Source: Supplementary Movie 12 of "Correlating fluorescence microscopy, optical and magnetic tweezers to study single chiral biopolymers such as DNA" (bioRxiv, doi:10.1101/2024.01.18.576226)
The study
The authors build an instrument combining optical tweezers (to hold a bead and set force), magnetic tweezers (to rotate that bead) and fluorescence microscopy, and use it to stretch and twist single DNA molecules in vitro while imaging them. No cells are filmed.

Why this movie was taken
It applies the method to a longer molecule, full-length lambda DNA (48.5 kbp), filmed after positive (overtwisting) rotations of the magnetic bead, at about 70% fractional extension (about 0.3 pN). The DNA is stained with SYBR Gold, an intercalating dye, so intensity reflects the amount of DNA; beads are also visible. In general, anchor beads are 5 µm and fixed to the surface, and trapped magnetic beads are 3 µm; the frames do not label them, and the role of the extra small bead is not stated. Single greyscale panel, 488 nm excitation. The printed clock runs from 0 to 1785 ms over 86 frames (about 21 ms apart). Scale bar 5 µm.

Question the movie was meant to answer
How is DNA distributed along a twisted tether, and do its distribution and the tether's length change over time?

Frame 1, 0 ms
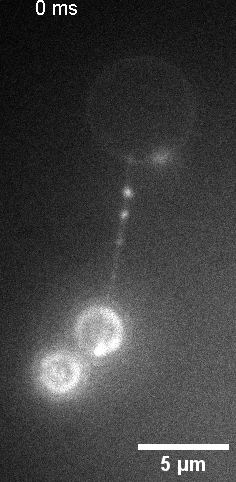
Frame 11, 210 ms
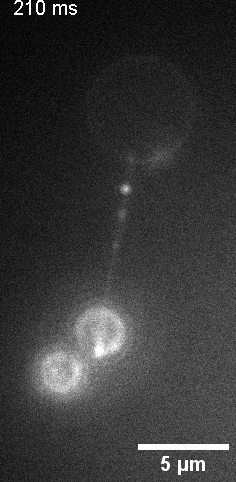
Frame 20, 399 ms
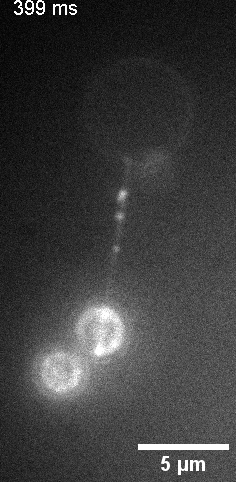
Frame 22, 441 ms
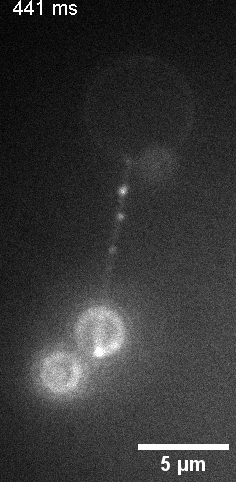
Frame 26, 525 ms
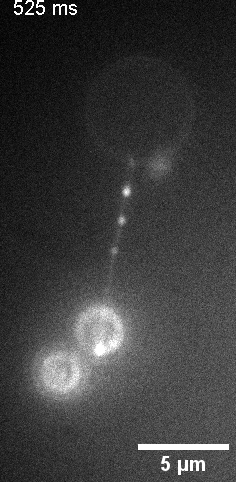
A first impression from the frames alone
Before the nick, the two outer foci shift toward the trapped bead one after the other. By eye on the sheets, the farthest focus moves about 0.5 µm outward, mostly before 400 ms, then stays roughly in place. The middle focus holds its position until about 400 ms, then moves about 0.3-0.4 µm outward by about 550 ms. The nearest focus only jiggles. The gap between nearest and middle grows while the bead-side strand shortens and tether length stays fixed. This can be read as a local length budget: the middle plectoneme pays DNA out on its anchor side as it dims, and the farthest takes DNA in from its bead side as it brightens. That would be slow exchange of turns between plectonemes, with slithering at constant total extension, and not random jitter alone. The pattern is seen; the mechanism is inferred.

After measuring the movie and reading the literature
Two DNA coils shift outward before the nick
On one twisted DNA molecule with three bright coiled spots, two of the three ended about half and a third of a micrometre nearer the held bead, but only the outermost spot's move is clearly more than random wandering, and brightness did not change in step with movement.

Limits first: this is one molecule, three foci and 0.84 seconds. The middle focus's shift cannot be told from a random walk, and no other movie can test the result (0 of 4 opened).

Overtwisted DNA coils on itself, and long molecules can carry several coils at once. Here one lambda DNA carries three bright foci. Do the outer two shift in turn, and does that mean DNA is traded between them?

The net shifts are real for two of three foci. The farthest ends 0.48 ± 0.04 µm and the middle 0.33 ± 0.03 µm closer to the trapped bead; the nearest changes by 0.08 ± 0.05 µm. The beads stay put, injected still spots do not shift, and referring positions to the attachment spot leaves the sizes unchanged. The farthest moves first, at about 1 µm/s; the middle does not move outward until about 380 ms. That both then stop is clear in the image frame but not relative to the attachment spot, which itself wanders by about 0.1 µm.

Allowing either a ramp or a step, the farthest focus beats simulated diffusion (p = 0.008 after correcting for three foci, 120 simulations). The middle does not (p = 0.083, corrected 0.15).

Content does seem to be re-shared. By fixed apertures the farthest focus gains about 1700 units while the middle loses about 1370 and the nearest 840, with the total changing by under 7%. The donor is therefore not settled. The proposed link between movement and content fails on timing: the farthest focus travels 0.23 µm while dimming, and the middle dims before and after its move, not during it. One correlation has the predicted sign (middle, r = -0.57, not significant) and one the opposite sign (farthest, r = +0.30). Slithering and exchange of turns remain inferences.

The source paper uses these tracks. Its Fig. 5g says mobility falls with coil size. A line through the all-lag mean square displacement nearly gives its values, and they vanish when the shifts are removed, though that test is partly circular. Equal foci often give a spread of this ratio by chance (about 71%), but the actual extremes less often (1-22%, depending on D). So three single tracks are weak support for a size law; they do not refute it. Fig. 5h calls the intensities stable, whereas with local background the farthest focus roughly doubles from its minimum and overtakes the middle.

Pinning and movement of plectonemes are already known or predicted, so this is a new case of a known kind. Several lambda tethers, imaged longer and fitted in the same way, would decide it.

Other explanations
1. Ordinary diffusion for both foci (about 0.40). For: M passes as a random walk; a walk with D about 0.04 µm²/s fits much better than fixed positions; two foci going the same way has chance 1/2. Against: F, p = 0.008 after correction, from only 120 simulations.
2. Literal length budget as the reader puts it (about 0.05). For: net F gain and M loss, and M's r = -0.57. Against: timing and the sign for F.
3. F dissolves and re-forms nearby (about 0.06). For: F nearly fades in frames 11-15. Against: continuous kymograph track.
4. Tilt, drift, focus or glow (about 0.04). Against: injected spots, beads, unequal shifts. Focus may still affect brightness: N dips in frames 18-19 and N and M dim together in 31-33.

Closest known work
Nearest: PMC10980717 (opened, passages), the published source. Same molecule and tracks, reduced to diffusion coefficients and 'stable' intensities. Left as new: the one-way net shift of 2 of 3 foci, and the change in F and M content above local background.
PMC6301789 (opened, passages): plectonemes pinned by sequence on 20 kb DNA; rough landscape of about 1 kT. Differs: dye-driven supercoiling; no exchange between coexisting coils in passages read.
PMC5224516 (opened, passages): simulated plectonemes diffuse by reptation and are pinned by tip bubbles. Same: move-and-rest expected. Differs: simulation.
PMC13365190 (opened, passages): plectonemes diffuse on 18 kb DNA and are pinned by EcoRV.
van Loenhout 2012 and Ganji 2016 are cited by the source but were not opened; they may already show exchange between plectonemes.

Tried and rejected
Bead, anchor and attachment drift; glow bias by injected fixed and moving spots; bead rotation: rim pattern keeps its angle to frame 41. A first simulation gave M p = 0.020 for a step alone; allowing either shape gives 0.083, so the step is not claimed. Claimed rest after the move: M frames 23-41 D = 0 (95% to 0.016), but frames 19-41 0.011 (0.001-0.060); F frames 27-41 D = 0 but bound 0.087 overlaps its earlier 0.019-0.184, so a change in mobility is not shown. F-M intensity r is +0.12 in frames 1-25 and 0.02 in 25-41, -0.26 overall: no frame-scale anticorrelation. A tight bp budget was dropped as too noisy.

